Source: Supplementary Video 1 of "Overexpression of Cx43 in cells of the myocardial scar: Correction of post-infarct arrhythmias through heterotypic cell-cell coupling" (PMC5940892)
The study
The authors make a freeze injury (cryolesion) in the left ventricular wall of adult female CD1 mice, inject lentivirus into the lesion 2-3 days later, and test whether expressing the gap-junction protein Cx43 in scar cells affects electrical conduction and arrhythmia.

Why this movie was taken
It is the control. The lesion received lentivirus carrying EGFP only (lvEGFP); a companion video shows a Cx43-virus heart. The heart was removed 12 days postoperatively, perfused on a Langendorff apparatus and loaded with di-4-ANEPPS, a dye whose fluorescence reports membrane voltage. A single greyscale panel is shown; whether brighter means depolarised is not stated. The camera views the anterolateral surface, including lesion, border zone and native myocardium, but no region is labelled. The heart is paced from its base at 300 ms intervals, then given a 200 ms extrastimulus. Recording was at 1,000 frames per second (the text also gives 2 ms resolution); the interval between movie frames is not stated. Pixels are given as about 70-100 µm in the original 100 × 100 recording. No clock or scale bar.

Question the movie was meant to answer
How does electrical activity travel over the heart surface in and around the lesion during pacing and after an extrastimulus?

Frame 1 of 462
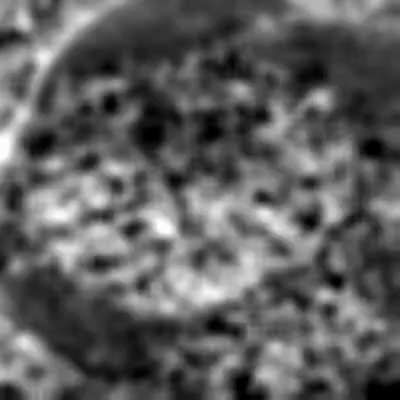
In this isolated, perfused mouse heart, each paced beat starts at the base and spreads as a depolarising wave. Sodium current fires each cardiomyocyte, and gap junctions, mainly Cx43 in ventricle, pass current to the next cell, so healthy ventricle normally activates within some ten to twenty milliseconds and then repolarises. Twelve days after freezing, the lesion should hold mostly fibroblasts, myofibroblasts, immune cells and matrix, bordered by surviving myocytes. Scar cells cannot fire their own action potentials, but may carry passive current if coupled. The EGFP-only virus adds no connexin, so this heart shows how far the unaided lesion conducts, and whether an early beat at 200 ms, reaching less recovered myocytes, slows or blocks around it.

At this moment the smooth, uniformly dark tissue along the upper and lower-left margins is at one shared voltage, as coupled native myocardium would be, probably resting between beats. The large central patch is mottled at a scale too patchy for a coherent wavefront. It is probably the lesion, where few excitable cells give a weak di-4-ANEPPS signal and noise dominates; similar mottling beyond the heart's edge supports that. One frame cannot establish polarity or conduction, so the first spreading change must test both readings.

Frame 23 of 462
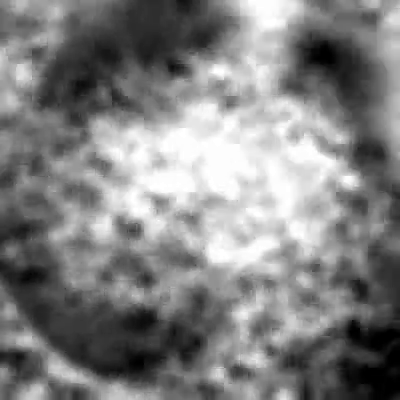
A paced beat is now crossing the heart. Depolarisation starts along the right-hand margin, including the lower-right tissue, from about frame 12, and the upper-right muscle follows a few frames later. It then moves into the mottled patch and, as a narrow band, into the upper rim, while the tissue behind it darkens again. That coherent sequence, from dark to bright to dark, far exceeds the earlier flicker and suggests that brighter means depolarised. Myocytes behind the front are probably repolarising, since mouse action potentials are brief, though filtering of the trace could shorten the bright phase.

The upper-left and lower-left margins stay dark, so native muscle there has not yet fired.

My first note implied the patch might be nearly silent; it carries a wave-timed signal. If it is the lesion, surviving myocytes or passive current through gap junctions could produce this, as could light from deeper muscle. If pixels are scaled individually, which the amplified noise suggests, small depolarisations would look large, so brightness here cannot show full action potentials. Whether the far-left margins fire after the patch or by a route around it should help separate these.

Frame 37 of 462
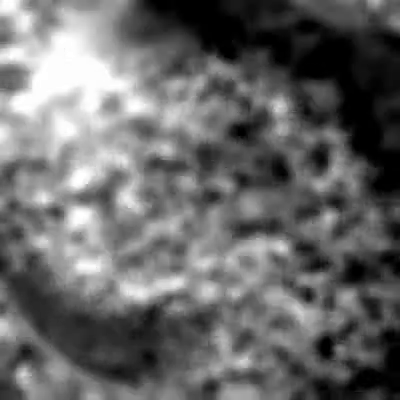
Native myocardium along the upper margin is now conducting the beat around the patch. Its depolarisation travels as a compact bright zone along the rim, from the upper right to the upper-left margin, as expected when well-coupled myocytes fire one another in sequence. The muscle behind it goes darker than the muscle still waiting to fire; that undershoot probably comes from filtering, so the bright phase cannot be read as action-potential duration.

The patch behaves differently. Its broad signal shifts leftward and reaches the neighbourhood of the upper-left rim while that rim is still dark, then fades into mottling. The rim lights up later, progressively along its length, rather than at once beside the bright patch. If the patch is lesion, its activity apparently did not excite this border, perhaps because coupling is weak or too little current is available. Light from deeper, earlier-activated muscle would also fit, so conduction through scar remains unproven.

The lower-left margin stays dark, so it has probably not yet fired.

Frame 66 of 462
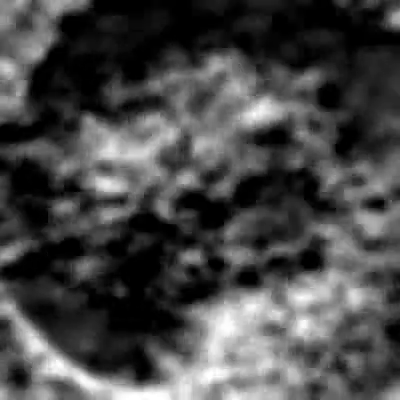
Surviving native myocardium is carrying the beat around the patch, and the lower-left muscle that was still waiting has now fired. From the upper-left rim, the compact depolarisation runs down the left margin, fills the lower-left muscle near frame 51 and continues along the lower border, each stretch darkening behind it. This one-way sequence fits myocyte-to-myocyte conduction skirting a poorly excitable region.

The patch's edge was already bright beside the lower-left muscle while that muscle stayed dark. The muscle then lit from its left end rather than along the shared border, so here too patch activity apparently did not trigger its neighbour. Weak coupling or a current too small for the muscle it must drive could explain this; deeper-muscle light remains possible.

On the lower border the front slows several-fold and loses its compact edge by about frame 65, where the native muscle meets mottled tissue. Fewer or poorly coupled myocytes there would do this. The lower-right tissue beyond brightens as a whole rather than behind a front, and it already fired with the right-hand margin some 50 frames ago, so it is not clearly part of this circuit's end. One circuit is not re-entry: nothing shows the upper-right muscle firing again.

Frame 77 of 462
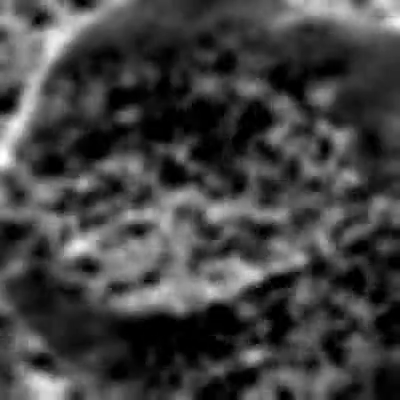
The paced beat has ended on the lower border. No compact depolarisation leaves it: the last-fired muscle there drops into dark undershoot, while the upper and lower-left native muscle recovers to an even grey, as quiet, well-coupled myocytes should. The front probably died where native muscle gives way to poorly excitable or poorly coupled tissue.

The patch changes out of step. Its bright upper part dims while its lower part brightens, and the lower-right tissue dims, shrinking toward the right, with no front crossing between them. The heart's outline swings at the same time: the lower-left edge is bright when the upper patch is, and the upper-left edge when the lower patch is. Opposite edges changing in opposite senses point to slight movement of the heart, perhaps from its contraction, rather than to voltage. Delayed activation of surviving strands is therefore the weaker explanation, though weak electrical signals could be hidden beneath the motion.

Upper-right muscle shows no clear re-excitation, so re-entry remains unsupported.

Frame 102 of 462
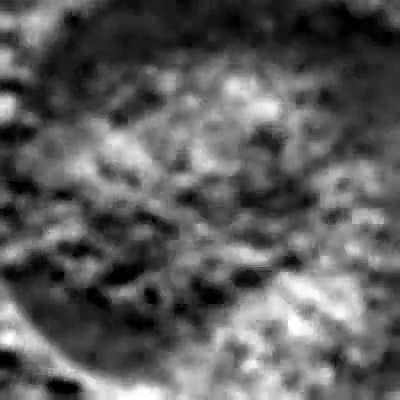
The native myocardium is resting between beats. The muscle along the upper and lower-left margins stays evenly dark, and no compact depolarisation enters it from the right, where the earlier beat began. Its sodium channels have probably recovered, leaving it excitable and waiting for the next stimulus.

The patch keeps changing, but not like conducting tissue. Its dim-upper, bright-lower pattern fades into mottling, returns almost unchanged, then roughly reverses, with the lower-right tissue also bright. The heart's outline changes with it: first the upper-left edge brightens, then the lower-left edge does while the upper-left one dims. The swing recurs about every 17 frames, too regular for scattered late firing, and opposite edges again change in opposite senses. Slight rocking of the heart, perhaps residual contraction or perfusion vibration, explains this better than voltage.

Delayed firing of surviving strands is therefore unlikely here. The patch's signal during the beat needs the same caution: it should recur, time-locked, with the next native wave.

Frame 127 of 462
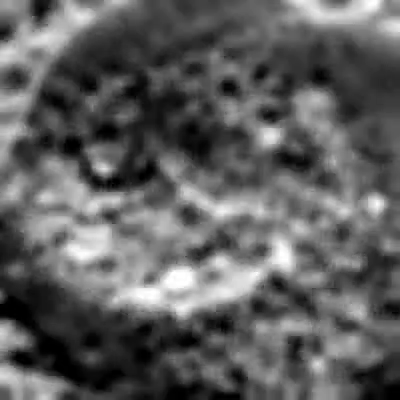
The native myocardium is still resting. The muscle along the upper and lower-left margins stays dark, and no compact depolarisation enters from the right, where the last beat began, so nothing here suggests re-entry or a spontaneous beat.

The patch keeps alternating at the same pace, one cycle about every 17 frames. Its bright-upper pattern gives way to bright-lower near frame 113, returns near 120, then evens out and reverses again, leaving the lower part bright against dark lower muscle. The heart's outline swings with it: the lower-left edge is bright when the upper patch is, and the upper-left edge is bright when the lower patch is. No front travels between these states. The bright spot cupped by a dark crescent is what shifting uneven tissue would produce, and the dark-stained or scarred surface of a lesion could supply that texture.

A steady rhythm that continues without any new native activation makes mechanical vibration likelier than a slowly relaxing contraction, though a contraction could have set it going. The patch therefore shows no convincing independent electrical activity, although weak voltage signals could be hidden beneath the motion.

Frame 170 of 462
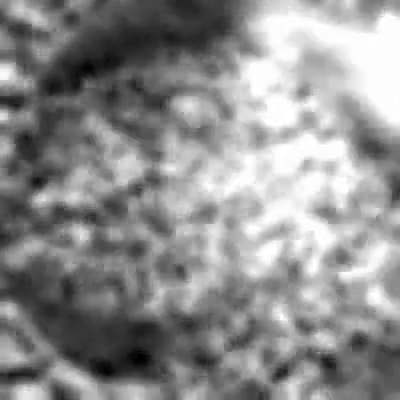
The ventricle is firing its next beat. Native myocardium along the right-hand margin and lower right fires first, near frame 163, and the upper-right muscle follows, depolarising strongly, while the upper-left and lower-left muscle still rests dark. The wave returns about 150 frames after the last; if this is the 300 ms paced interval, each frame spans about 2 ms, matching the stated resolution.

Until just before this, the patch only continued its alternating flicker. Now its right half brightens with the native wave, well above that flicker. I asked for exactly this recurrence, and it argues for real depolarisation, since contraction should lag the upstroke. Whether surviving myocytes, coupled scar cells or deeper muscle produce it remains open.

The patch's right half follows the right-hand margin by a few frames, just as in the first beat, so activity again appears to enter from that side. The dark strip between the bright patch and the margin is probably muscle that fired first and is already in its dark phase behind the front.

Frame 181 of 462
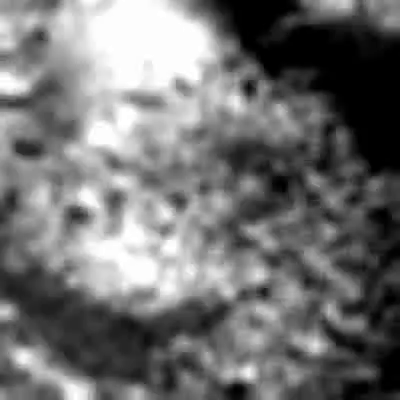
The second beat repeats the first: native myocardium carries depolarisation leftward along the upper rim, and the upper-right muscle falls into a deep dark phase behind it. The rim front creeps at first, then broadens and speeds up into the upper-left muscle, perhaps because a narrow strip of well-coupled myocytes beside the lesion must excite a wider mass. At about 2 ms per frame, this partial crossing takes some 20 ms, which would be slow for healthy ventricle.

The patch's signal runs ahead, sweeping from the right half through the upper part to the lower left. It briefly joins the bright rim at the top, yet lies bright beside the upper-left muscle while that is dark, and now beside the still unfired lower-left muscle. This repeatable sequence strengthens the case that the beat-linked signal is voltage, not rocking, and again shows little sign of the patch exciting its border. Deeper myocardium activating earlier could produce it without conduction through scar.

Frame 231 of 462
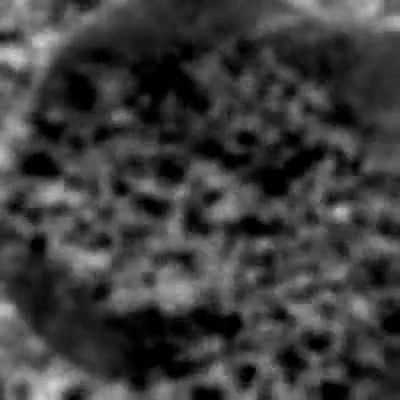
The second beat has run its course around the patch, and the native muscle is resting again. Depolarisation passed from the upper-left rim down the left margin, filled the lower-left muscle near frame 200, then slowed along the lower border and faded there by about frame 216, as in the first beat. The upper-right muscle did not refire, so I see no re-entry. At about 2 ms per frame, the lower-left muscle fires some 60 ms after the upper-right muscle, and the front takes 80 to 90 ms to fade on the lower border, far slower than normal ventricle, though the path length is uncertain.

The patch's lower-left signal had largely faded before the adjoining muscle fired. That strengthens the case that patch activity did not excite this border; weak coupling or deeper-muscle light would both fit. Just inside the upper rim, a bright band trailed the rim's depolarisation, perhaps late-firing border myocytes, although filter rebound or motion could produce it.

Regular pacing would bring the next beat near frame 320; an extrastimulus, nearer 270.

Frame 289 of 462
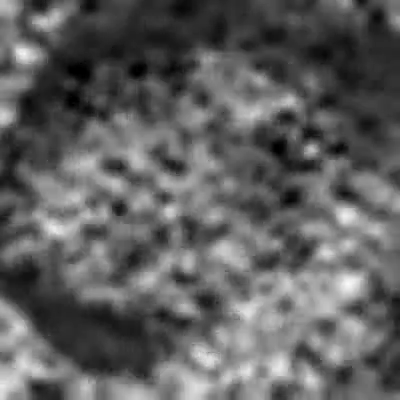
The native myocardium stays at rest through this interval, excitable but not yet fired. Muscle along the upper and lower-left margins remains evenly dark, and the deep undershoot along the lower border fades to the same level, the tail of the second beat. No compact depolarisation starts at the upper right.

I had placed a possible 200 ms extrastimulus near frame 270, but no wave appears there. So if frames are about 2 ms apart, this beat was probably followed by ordinary pacing, due near frame 320. A failed capture, or a wrong timing estimate, would also fit.

The patch and lower-right tissue brighten without any native wave. The lower patch then briefly stands out against a dimmer upper patch before the brightness evens out again. It resembles the between-beat alternation after the first beat, so rocking and amplified noise are likelier than late-firing scar-border myocytes. I see no front, and no evidence that the lesion stores or re-launches the beat.

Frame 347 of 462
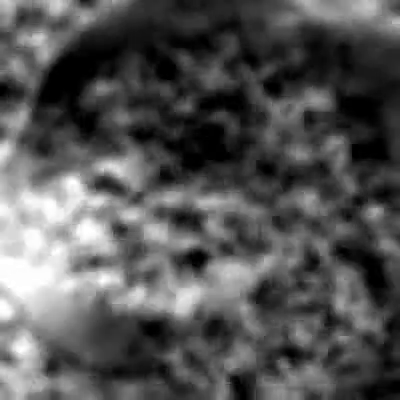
The third beat is circling the patch by the same native route, arriving almost exactly when 300 ms pacing predicted. Upper-right muscle fires near frame 318, the front crosses the rim into the upper-left muscle by about 337, and the lower-left muscle is now lighting from its left end. At about 2 ms per frame, that is again slow, near 60 ms. This favours regular pacing over failed capture.

The patch seems to respond in two phases. Its early signal reaches the lower left before the adjoining muscle fires, then dims. A second brightening follows the native front, extending inward from the upper-left rim and now from the left margin. So my picture of a wave confined to the rim was too strict: native muscle, a strong current source, may drive surviving border myocytes or coupled scar cells, while the early phase may be deeper muscle. Motion and scattered light could widen this inward spread. A 200 ms extrastimulus would now fall near frame 418.

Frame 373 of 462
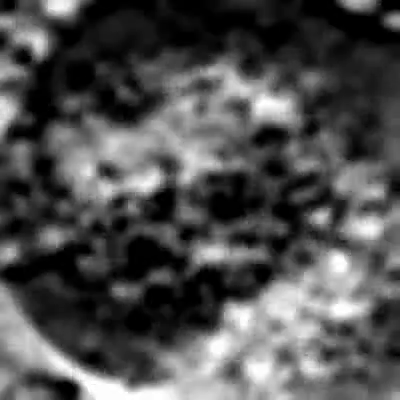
The third beat finishes along the same native route. The lower-left muscle fires fully by frame 351, then depolarisation moves along the lower border over the next ten or so frames, about 20 ms at the assumed rate, with deep undershoot behind it. The front disperses into the lower-right mottling and fades. Upper-right muscle does not refire, so this slow circuit again ends without re-entry, probably because it meets refractory or poorly coupled tissue.

The brightening I saw extending inward from the left margin fades by about frame 356, as the native front leaves. It therefore tracked its neighbour rather than propagating onward, favouring passive border current or scattered light over a self-sustaining wave in the patch.

The patch then flips from bright-lower to bright-upper, while the brighter heart edge switches from upper left to lower left. Reversal within roughly 20 ms fits mechanical vibration better than slow relaxation, so I read no late firing here, including at the lower right.

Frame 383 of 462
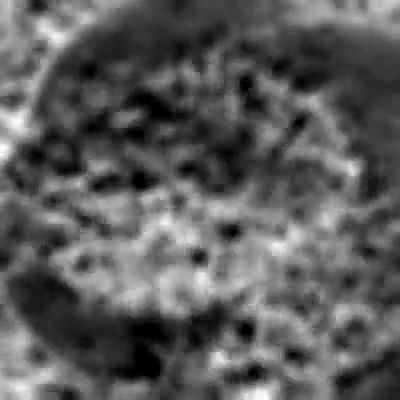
The native myocardium has returned to rest after the third beat, and nothing new is conducting. Muscle along the upper and left margins settles to an even dark level, while the deepest undershoot remains in the lower-border muscle. That fits the order of activation, because the muscle that fired last should recover last, though filtering probably exaggerates it.

The patch reverses again. Its bright upper part fades to even mottling, then its lower part brightens within about ten frames, roughly 20 ms, with no front crossing between them. The bright heart edge switches from lower left to upper left at the same time, so rocking explains this better than late firing of surviving myocytes.

The first beat left a similar bright-lower pattern at roughly the same delay. I had favoured pump vibration, but this recurrence hints that contraction sets off at least some of the motion. Native muscle should be excitable again by frame 418, when a 200 ms extrastimulus would arrive.

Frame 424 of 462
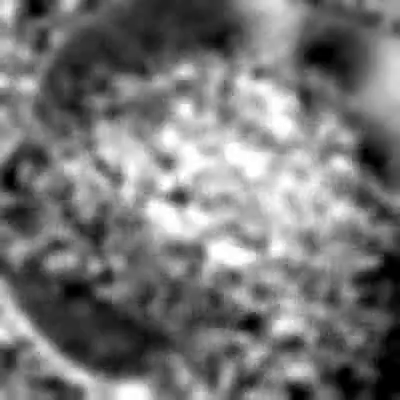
The ventricle has captured what is almost certainly the 200 ms extrastimulus. The right-hand margin fires near frame 413 and the upper-right muscle depolarises by 417, about 100 frames after its third-beat firing, so at 2 ms per frame its sodium channels had recovered enough for an early upstroke. The upper-right signal is dimmer than in the paced beats, however, which hints at incomplete recovery. By 424 the front is a narrow bright zone on the upper rim, while the upper-left and lower-left muscle still rests. The early beat has not blocked here, but it enters the rim about three frames, or 6 ms, later than a paced beat does.

Behind the front, upper-right muscle is already black, yet the far-right margin, which lit with the base and then dimmed near 420, is bright again. In the paced beats this second phase was only a shoulder. Less recovered muscle there, fired late by its upper-right neighbour, could explain it; one late bright region does not establish re-entry.

The patch, which had only been swinging between bright-upper and bright-lower, now brightens broadly through its centre and right half, ahead of the rim front, while the lower-right tissue turns dark. This fourth time-locked response again favours beat-linked voltage, possibly from deeper muscle. The next test is whether the upper-left muscle fires near frame 434, as third-beat timing predicts, or later.

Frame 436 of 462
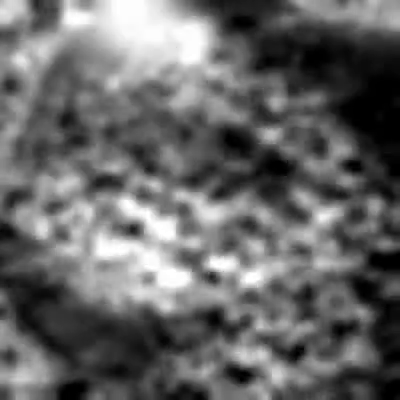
The extrastimulated beat is getting past the patch along the native rim, but with a small added delay. The front peaks midway along the rim near frame 428, about three frames later than in the paced beats, and reaches the near end of the upper-left muscle near 435, about four frames late. At 2 ms per frame that is some 6 to 9 ms added to a crossing that normally takes about 30 ms. The rim front barely moves until about 428, then broadens and speeds up. The creep also occurred in earlier beats, so it probably reflects a narrow or poorly coupled strip driving a larger mass; the extra delay points to incomplete sodium-channel recovery making that strip a weaker source at 200 ms.

The patch again runs ahead of the rim. Its signal dims first on the right and withdraws leftward and down, leaving its lower left bright beside lower-left muscle that has not fired. This ordered shift favours voltage, perhaps from deeper muscle, although the final bright-lower pattern resembles the earlier rocking.

The far-right margin darkens again without launching another wave, so re-entry remains unsupported. The left end of the lower-left muscle should light near 450 if the delay grows no further.

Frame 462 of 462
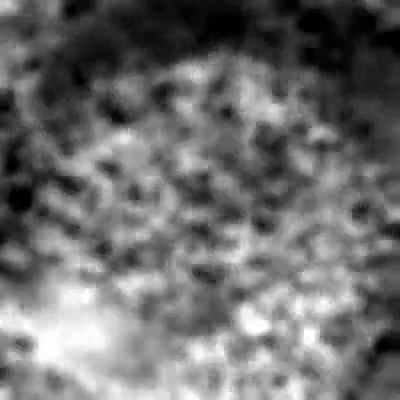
The extrastimulated beat slows further along the left margin but does not block. Upper-left muscle peaks near frame 438, about five frames later than in the paced beats, and is deeply dark by 448. The left margin then fires near 452, some nine frames late, and the lower-left muscle, which I predicted to light near 450, is still resting at 453. It lights from its left end at about 456 and the depolarisation spreads inward by 462. That is about 40 frames after upper-right firing, against 30 in the paced beats, an added delay of roughly 20 ms at 2 ms per frame.

About half of that delay was gained on the upper rim and most of the rest on the left margin. Between 445 and 453, the broad brightening along the left margin and adjoining patch is the front itself crossing slowly: it takes about ten frames from the upper-left edge to the left margin, against about five before. Incompletely recovered sodium channels in poorly coupled border myocytes probably supplied too little current to excite the larger mass promptly, though motion could add to this signal.

The unaided lesion provided no evident shortcut. Slow conduction can favour re-entry, but upper-right muscle has not refired, and the movie ends before this circuit finishes.

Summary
Coupled myocytes carry each paced beat from cell to cell by sodium current and gap junctions. Native muscle along the right-hand margin and lower right fires first, and the upper-right muscle follows, peaking near frames 19, 169, 319 and 420. Intervals of about 150, 150 and 100 frames match 300, 300 and 200 ms, which supports 2 ms per frame and identifies the last beat as the extrastimulus.

Each time, depolarisation followed the upper rim, reaching the upper-left muscle in roughly 30 ms in the paced beats. In those three beats it then ran down the left margin, fired the lower-left muscle at about 60 ms, slowed on the lower border and faded there by about 90 ms. The mottled patch, probably the lesion, gave a beat-linked signal that reached the lower left before its neighbours fired, without evidently exciting them. Between beats it swung between bright-upper and bright-lower about every 35 ms, with opposite heart edges in opposite phase, most likely from motion. The extrastimulus fell about 10 ms behind on the upper rim and about 20 ms behind by the lower-left muscle, which lit near frame 456. No re-entry was seen before the movie ended.

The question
Partly. Surface activation travels around the probable lesion through native muscle (frames 12–65, 162–216, 312–363), and I saw no shortcut through it. Although the lower right brightens at the start of each beat, no front runs from it into the lower-left muscle, which waits and fires from its left end. The route is therefore one-way. After the extrastimulus, conduction follows the same route without block up to the last frame, but it slows on the upper rim (417–440) and again on the left margin (442–462).

The patch is not electrically silent in this recording: frames 170–181 and 420–436 show time-locked signals. Whether they come from scar cells, surviving myocytes or deeper muscle cannot be decided, because regions are unlabelled, contrast appears amplified and motion intrudes. Only one extrastimulus is shown, and the movie ends before its wave has completed the circuit, so any re-entry that followed would lie beyond the last frame. This control alone cannot show what Cx43 changes.

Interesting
First, the patch's signal crosses from right to lower left in about 20 ms and reaches the lower left while adjoining surface muscle rests (frames 30, 181, 330). Deeper myocardium conducting beneath a shallow scar could explain this: in infarcted rat hearts, border tissue that was silent at the surface had normal action potentials below about 300 µm (PMC6199960). Passive spread through coupled scar cells is also known in mouse cryoinjury scars (PMC4886689). I am fairly confident of the order, but not of the source. Transmural optical mapping or intramural electrodes, with motion blocked by blebbistatin and histology of the same heart, would test it.

Second, the extrastimulus loses time in two places, where the front enters the upper rim and at the left margin, while the right-hand margin, nearest the pacing site, fires on time. Poor coupling or slow sodium-channel recovery there could make local weak points for re-entry. The delays exceed the one- to two-frame spread among the paced beats, but confidence is moderate, from one early beat. Varying the coupling interval and pacing site, then staining Cx43 and Nav1.5, would test it.

Third, the rim front creeps, then accelerates about threefold into the upper-left muscle (168–181), and the lower-border front slows several-fold before fading (54–65, 204–216). A narrow strip driving a larger mass, and thinning or poorly coupled muscle at the far end, would do this through current-load mismatch. Confidence is low to moderate, since curvature and fibre direction could contribute. Reversing the pacing direction and mapping fibres would help.

